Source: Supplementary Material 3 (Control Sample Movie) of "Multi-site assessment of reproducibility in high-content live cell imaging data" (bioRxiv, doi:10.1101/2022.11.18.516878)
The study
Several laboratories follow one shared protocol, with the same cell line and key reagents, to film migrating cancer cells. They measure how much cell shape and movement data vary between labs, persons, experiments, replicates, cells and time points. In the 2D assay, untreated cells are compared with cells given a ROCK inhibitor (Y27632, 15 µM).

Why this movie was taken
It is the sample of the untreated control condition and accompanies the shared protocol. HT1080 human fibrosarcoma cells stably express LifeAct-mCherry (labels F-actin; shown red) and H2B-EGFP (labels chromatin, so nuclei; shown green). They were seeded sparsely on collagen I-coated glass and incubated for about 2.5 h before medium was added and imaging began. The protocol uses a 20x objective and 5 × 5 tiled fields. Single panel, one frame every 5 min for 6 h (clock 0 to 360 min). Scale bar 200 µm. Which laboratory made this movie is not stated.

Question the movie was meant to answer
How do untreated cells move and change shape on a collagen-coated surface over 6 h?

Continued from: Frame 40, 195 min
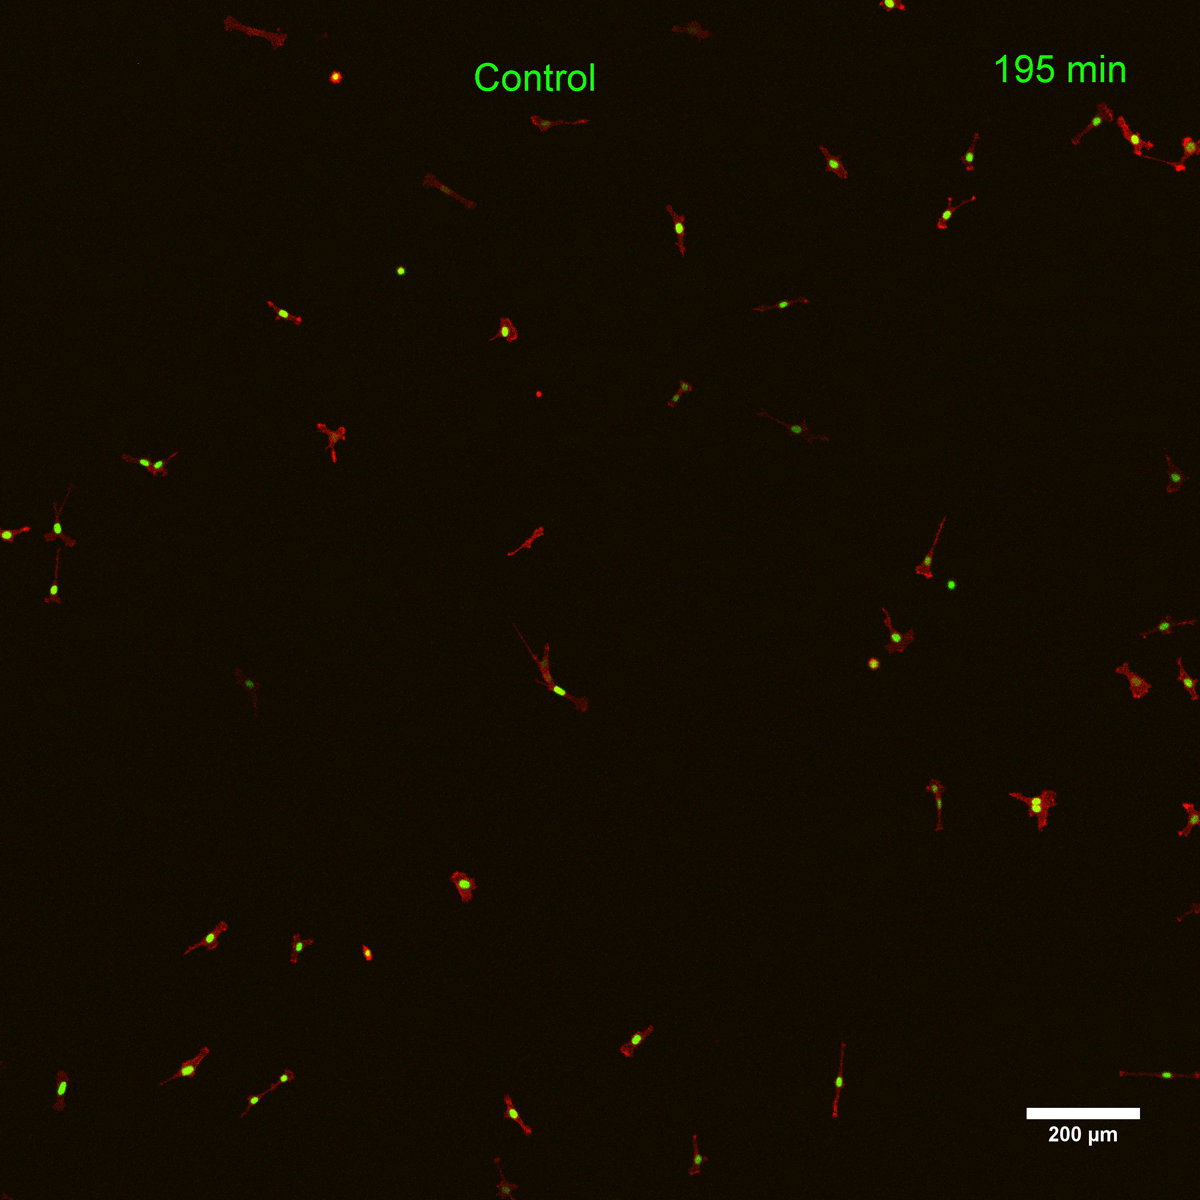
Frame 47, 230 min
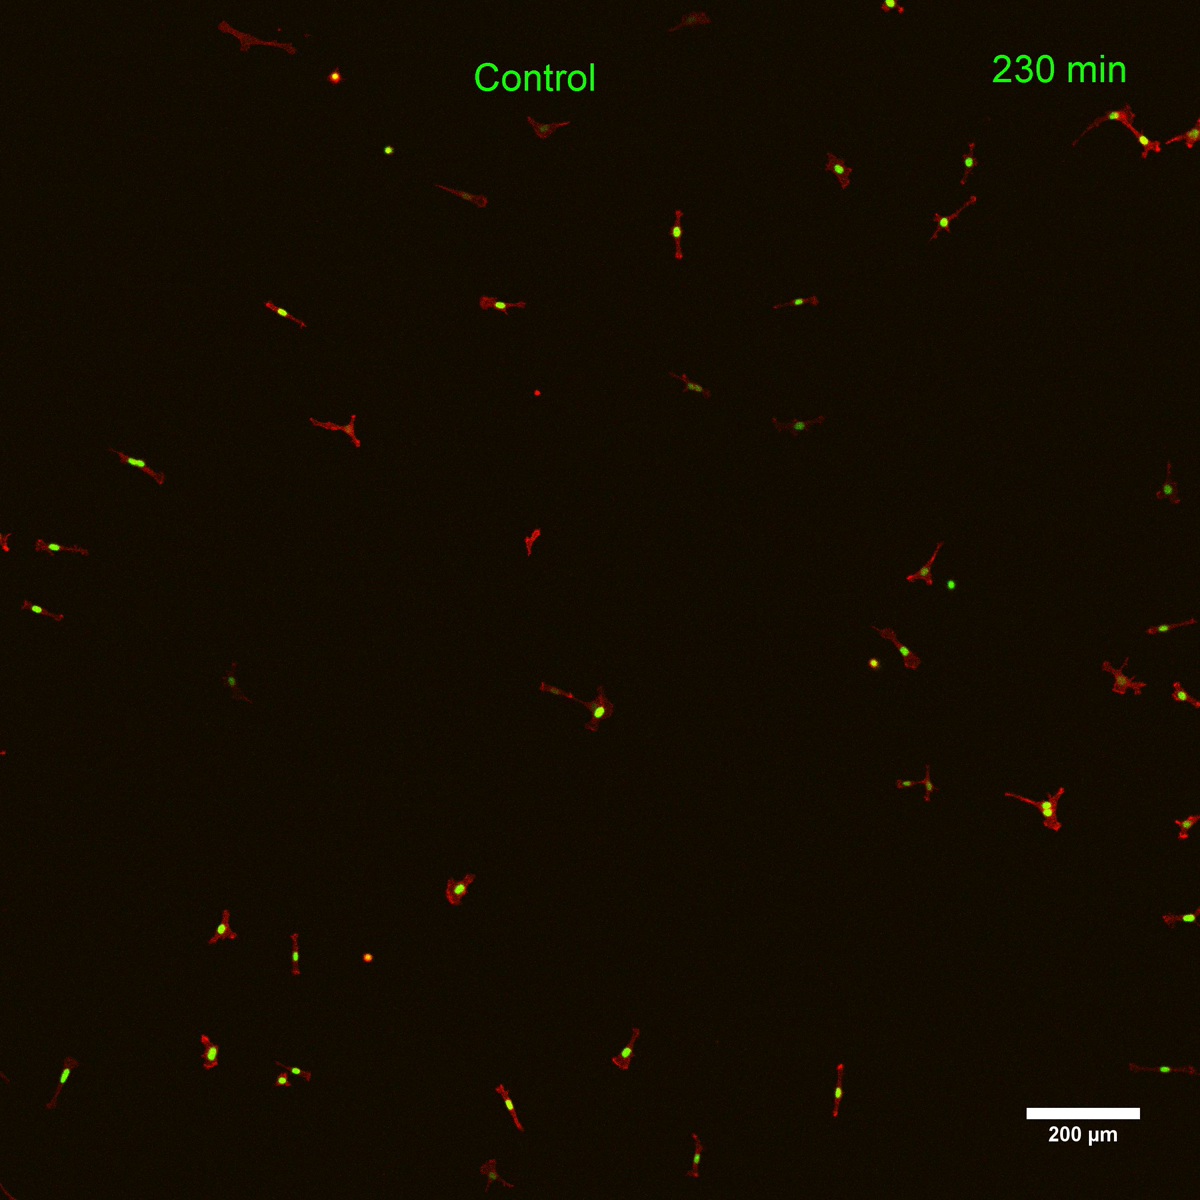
Crawling cells repeatedly turn at right angles by the same route, so the T-shaped turn is not peculiar to one cell. Two neighbouring cells each begin with a long tail opposite two lobes. Each tail is withdrawn and the cell is re-drawn as a spindle roughly perpendicular to it, suggesting that a split Rac-driven front becomes the new axis while ROCK–myosin contraction removes the old rear.

Some cells travel in contact. An H2B-bright cell leads a train, advancing about 75 µm (2 µm/min) with two dim nuclei behind it, the daughters of the division seen at the start. By 230 min one dim nucleus lies against the bright one, while the other is in a cell that has drawn in its old tail, swung into line and trails on a thinning LifeAct link. Other sisters also come together. The 165 min daughters' nuclei close from about 25 to 13 µm and then share one spindle, and the 55 min pair closes from about 65 to 35 µm, mostly during 210–225 min. A residual link could explain both, but so could chance steering.

One small cell loses its last process and rounds. Two other spheres stay undivided for all 35 min, so prolonged mitosis or ill health are both possible. The anucleate fragment remains LifeAct-positive but does not crawl, whereas the small round body drifts about 210 µm.

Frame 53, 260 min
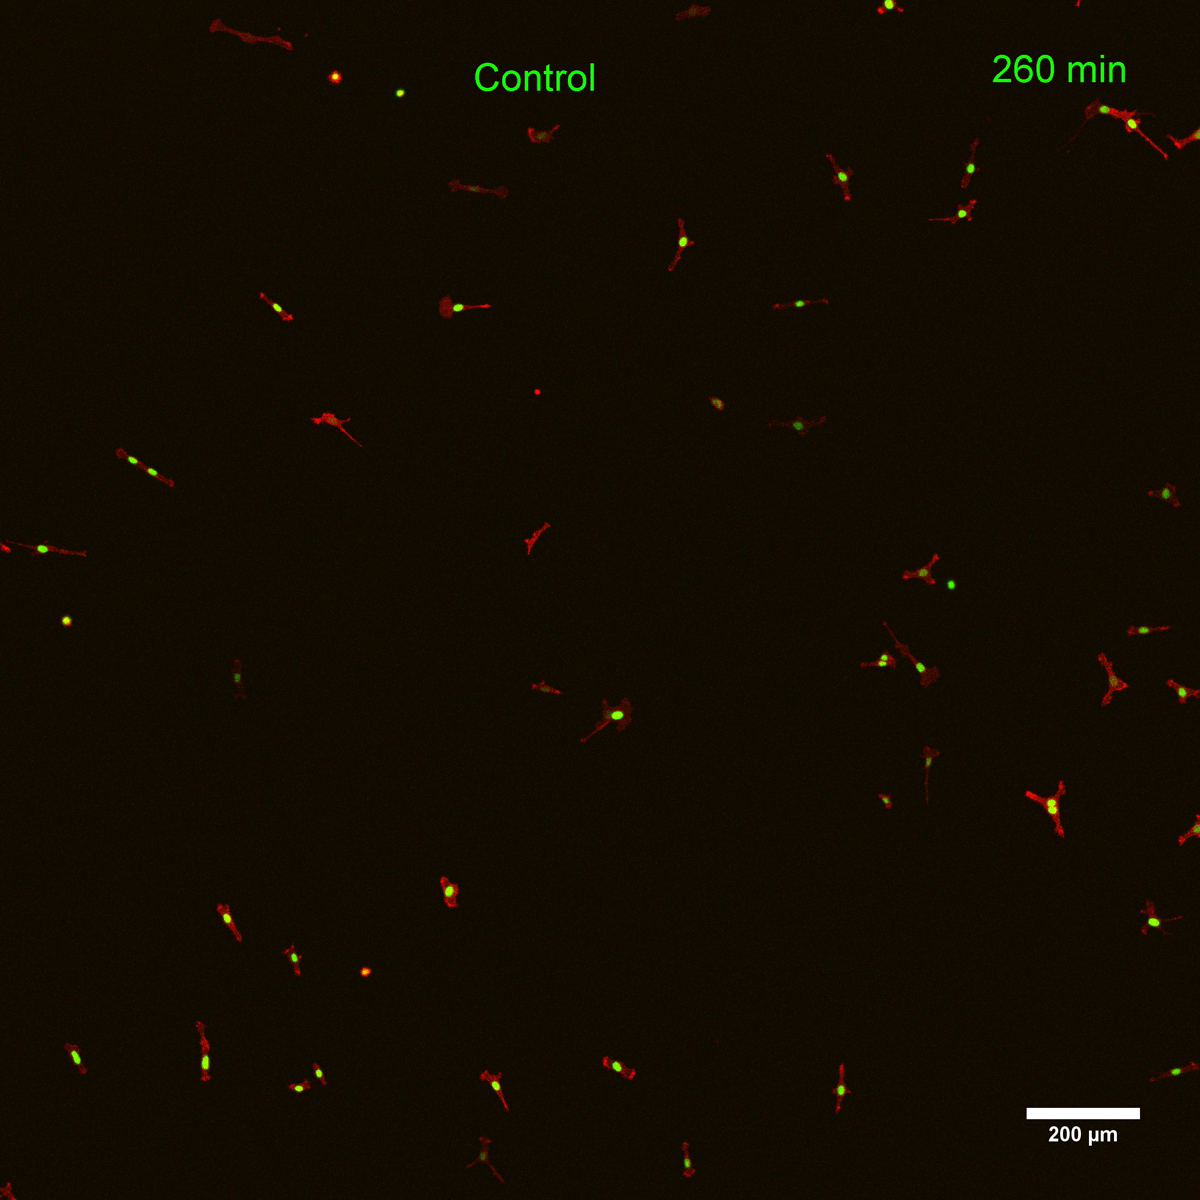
Division and contact loss are now separating cells. One sphere that had stayed undivided lengthens by 255 min and at 260 min shows two close H2B masses within a spreading outline, so prolonged mitosis, not ill health, now fits it best. Another sphere elongates briefly around 245–250 min and rounds again, as if its new adhesions failed. A spindle cell rounds between 255 and 260 min, its nucleus shifting about 60 µm, which suggests sudden release of one end and recoil toward the end still attached; mitotic entry is possible. The spindle shared by the 165 min daughters also compacts, but it still holds their two nuclei, so a new mitosis is unlikely there.

Cell contacts prove temporary. The H2B-bright cell builds a fan, draws out a new tail and parts from one dim follower: the strand between them thins until 250 min and is gone by 255 min, while the other dim nucleus stays against the bright one. The 155 min daughters part at the same time. A LifeAct strand joins them until 250 min and is gone at 255 min, when one nucleus jumps about 17 µm, as if a taut link had given way; by 260 min they are about 100 µm apart. Elsewhere, a fan-led cell sustains about 2.5 µm/min, its tail stretching and then shortening. The small round body drifts about 100 µm, mostly during 235–240 min, which again fits passive movement.

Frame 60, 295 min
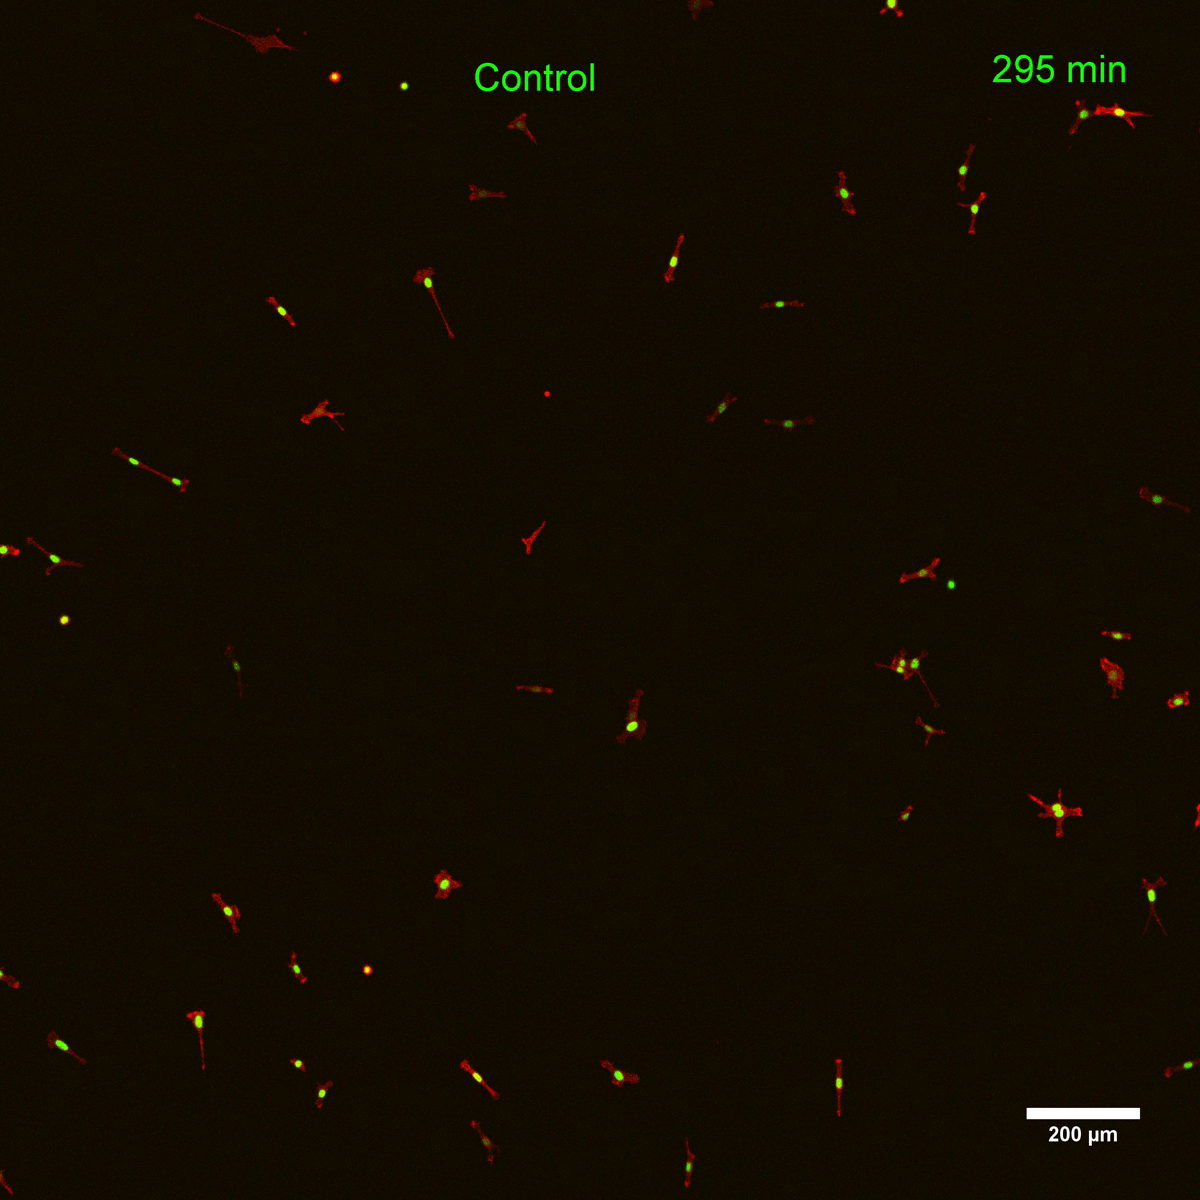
Turning by rear collapse is still reshaping the crawling cells. A fan-led cell draws in its tail and compacts by 265 min. It then sends its LifeAct-rich front off at a steep angle to its old path and stretches a new tail of about 100 µm. A larger cell replaces its tail with opposed lobes across its old axis, so this T-shaped turn recurs. ROCK–myosin contraction probably withdraws the old rear while Rac-driven actin growth builds the new axis.

Another cell moves straight instead: its nucleus advances about 70 µm (2 µm/min) toward a leading lobe as a tail forms behind. The daughters of the 75 min division, together since about 200 min, now pull apart, their nuclei going from about 40 to 85 µm with a thin LifeAct strand still between them; this could be an unsevered bridge or adhesion.

The compacted body holding the 165 min daughters respreads by about 275 min as one spindle. It seems to have a single nucleus, but its H2B signal is close to that of the two nuclei before, so they probably overlap; failed cytokinesis or two closely stacked cells are both possible. The long-standing two-nucleus body grows extra arms but stays joined, which favours a binucleate cell. The 260 min daughters stay side by side while a crawling neighbour turns back to touch them.

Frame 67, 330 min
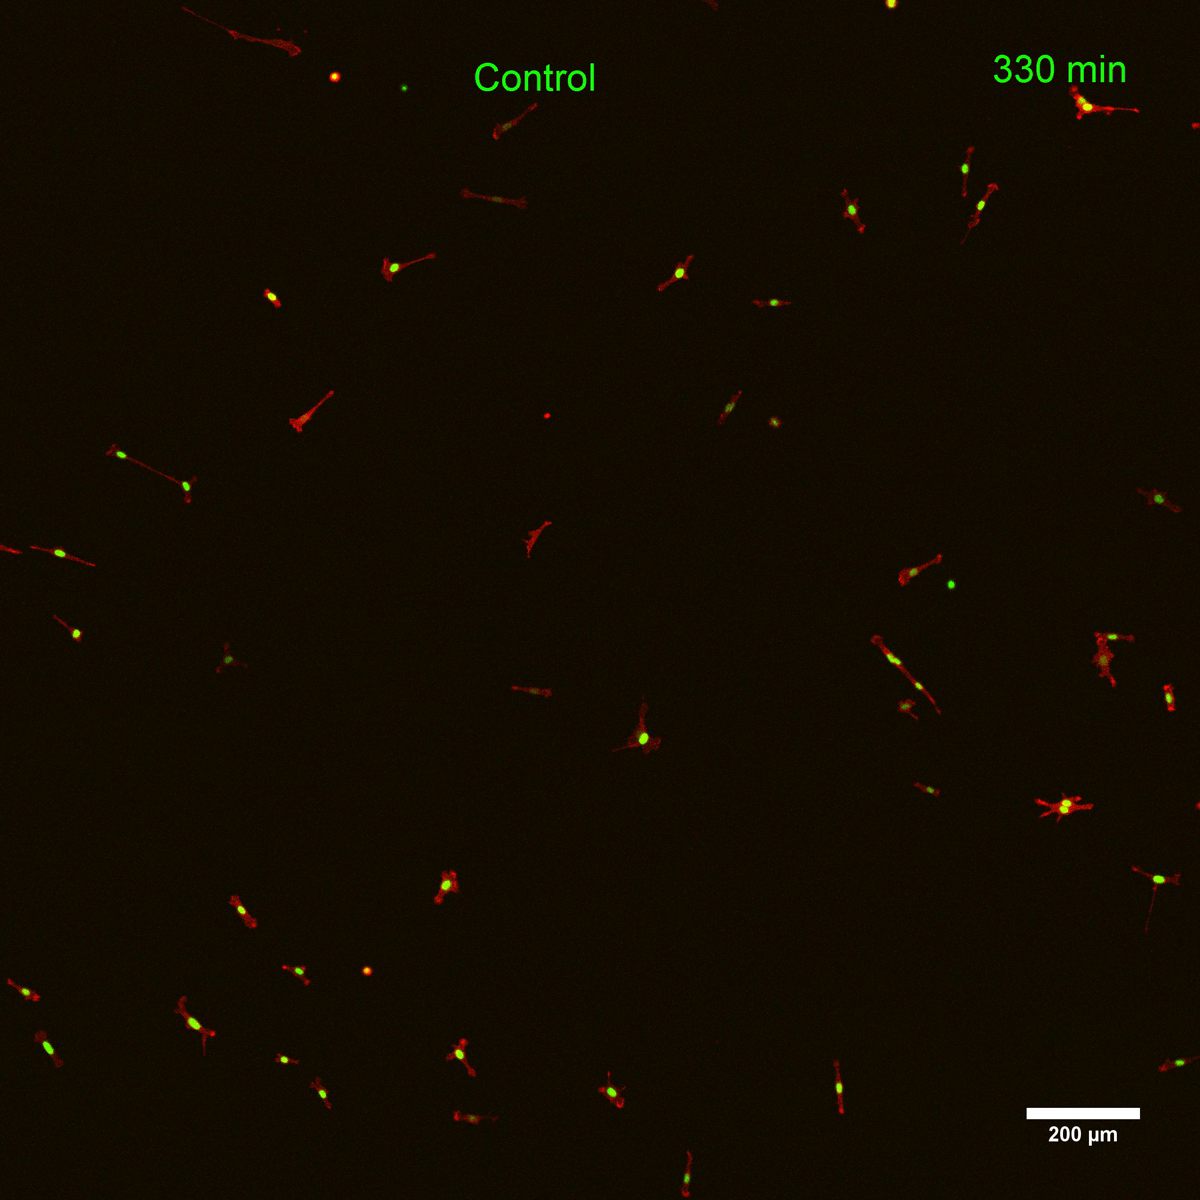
Contact is now rearranging some cells, while the linked pair keeps separating. The 260 min daughters and their neighbour form a three-nucleus cluster, with the neighbour's long tail to one side. From about 310 min one daughter's nucleus shifts along that tail, and by 330 min an almost straight array of about 185 µm spans the group, with the other daughter's nucleus pressed against the neighbour's; this is consistent with opposed ends pulling outward. The linked pair's nuclei separate from about 80 to 130 µm, yet a LifeAct strand still joins them, so either an unsevered bridge between these sisters or tail-to-tail adhesion is possible. Another pair instead converges until its nuclei nearly touch.

Tail collapse again precedes turning: one cell compacts around 305–310 min, then crawls off with a new tail of about 70 µm. Two others broaden across their old axis while a tail remnant persists, so the new axis can form before rear withdrawal finishes.

One sphere respreads with a single nucleus, while two spindles round up. The small round body that had been drifting, now still, loses nearly all its LifeAct and about 40% of its H2B between 315 and 320 min, and neither returns. This suggests that its membrane ruptured, and it favours a dying cell over an amoeboid one.

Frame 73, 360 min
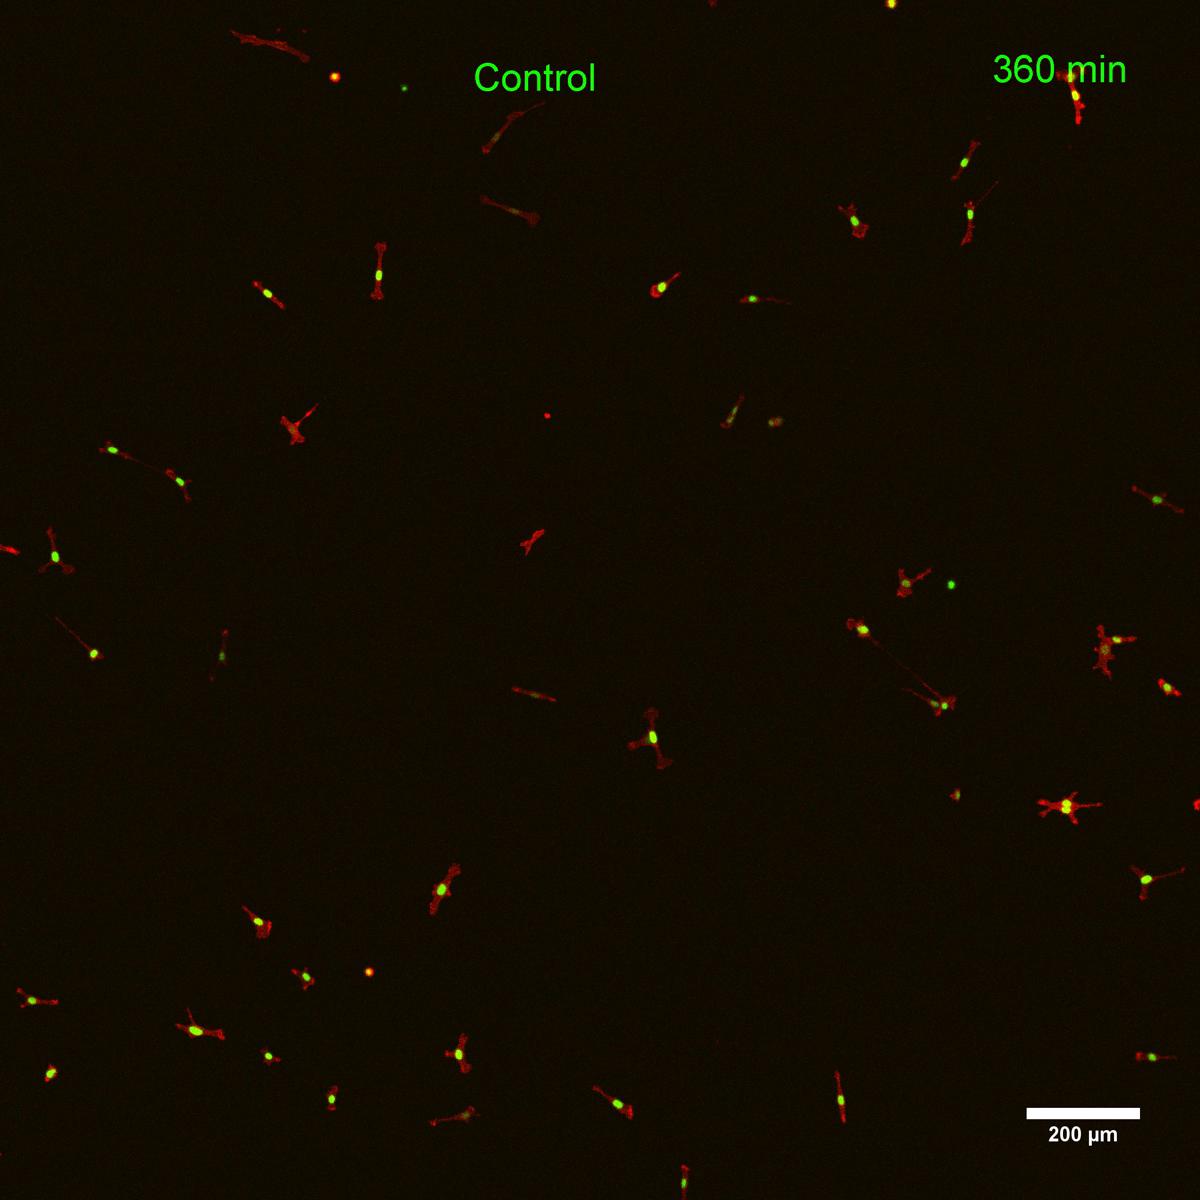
The cluster formed by the 260 min daughters and their neighbour now pulls apart. The body that leaves carries two overlapping nuclei, the neighbour's and one daughter's, while the other daughter stays near the far end; the nuclei go from about 65 to 195 µm apart, fastest around 335–345 min, and a LifeAct strand thins between them without visibly breaking. The leaving body carries a fan at its far end, so outward traction probably stretches a shared tail or an unsevered bridge between sisters; the daughter left behind now touches a dim neighbour. The older linked pair instead stalls at about 130 µm, its strand nearly invisible.

Polarity remains plastic to the end. One tailed cell withdraws its tail by 345 min and becomes a roughly 100 µm spindle across its old axis. Another reverses outright: its thin end broadens by about 340 min and its former front becomes the tail, suggesting that Rac-driven protrusion swapped ends.

A small sphere's H2B splits by 340–345 min and the cell becomes two-lobed, confirming another mitosis. In a nearby spindle the 165 min daughters' overlapping nuclei slide apart at the same time without any rounding, so this is not a new division. The faded round body stays put. With ROCK active, untreated cells thus keep crawling, turning and dividing throughout the 6 h.

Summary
HT1080 cells on collagen I crawl by cycling through protrusion, stretching and rear withdrawal. A LifeAct-rich fan or lobe leads, the nucleus follows, and a thin tail stretches and then retracts. This fits the known mesenchymal scheme of Rac-driven actin growth in front and ROCK–myosin contraction behind, though neither activity was measured here. By 45 min cells crawl in unrelated directions. From 60 min many turn at steep angles: the front splits into opposed lobes, the old tail collapses, and the lobes become a new axis. One such cell left a LifeAct-positive, anucleate piece of tail behind at 150 min.

Division interrupts crawling. H2B splits near 55, 75, 155, 165, 260 and 340–345 min, and the 75, 155 and 165 min daughters respread within about an hour. Other rounded cells respread with a single nucleus, so rounding alone does not prove mitosis. Sisters often stay in contact, some joined by LifeAct strands. One small round body drifts hundreds of micrometres, up to about 9 µm/min before 240 min and faster in one step, then abruptly loses its LifeAct at 320 min, so its travel should not be counted as migration.

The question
Untreated cells mostly move individually, at about 1–3 µm/min when actively crawling and up to about 12 µm/min in brief recoils, switching between fan-with-tail, spindle, multi-armed and round shapes. Travel varies widely. Across about 36 nuclei followed for at least 5 h, the median net shift is about 110 µm. The long-tailed cell of 0 min ends roughly 450 µm away at 360 min (about 1.2 µm/min net), whereas one bipolar spindle shifts only about 30 µm between 195 and 360 min.

The movie answers the question clearly as description and partly in numbers. Frames at 0, 125, 195, 295 and 360 min show the shapes and displacements, and 125–160 min shows one full turn. Full population speeds need every cell tracked by hand-checked paths, because nuclei meet and overlap. In the companion Y27632 movie the longest continuous LifeAct outlines, some perhaps of touching cells, reach about 250–380 µm between 60 and 360 min, against 150–200 µm here. That fits ROCK-dependent rear withdrawal, though one movie per condition cannot prove it.

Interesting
1. Turning by tail collapse. Several cells re-form as spindles across their old axis, perhaps because competing lobes share tension and the loser retracts. I am confident of the pattern but not the mechanism. Rac and RhoA biosensors, local photoactivation of Rac, and turn counts with Y27632 would test it.

2. Sisters that separate late or not at all. The 75 min daughters come back together and then stretch a strand to about 130 µm between nuclei that lasts to 360 min. The 155 min daughters lose theirs between 250 and 255 min, with a sudden recoil. The 165 min daughters end with both nuclei in one spindle. An unsevered midbody bridge is plausible, since bridges are under tension as daughters crawl apart and pulling can delay abscission in HeLa cells [PMC9730121]; adhesion or, for the last pair, failed cytokinesis remain possible. I am confident of the kinship but not of the bridge. Labelling tubulin, a midbody marker and the membrane, or photobleaching one cell to test for exchange, would decide.

3. A persistent cell fragment. The anucleate piece keeps LifeAct signal for over 200 min, suggesting its membrane stays sealed, unlike the drifting body that lost its signal. It shifts about 40 µm after 295 min, more likely by drift than crawling. I am confident it persists but unsure it is alive. Viability and membrane dyes with faster, higher-magnification imaging would show whether it stays metabolically active or protrudes.

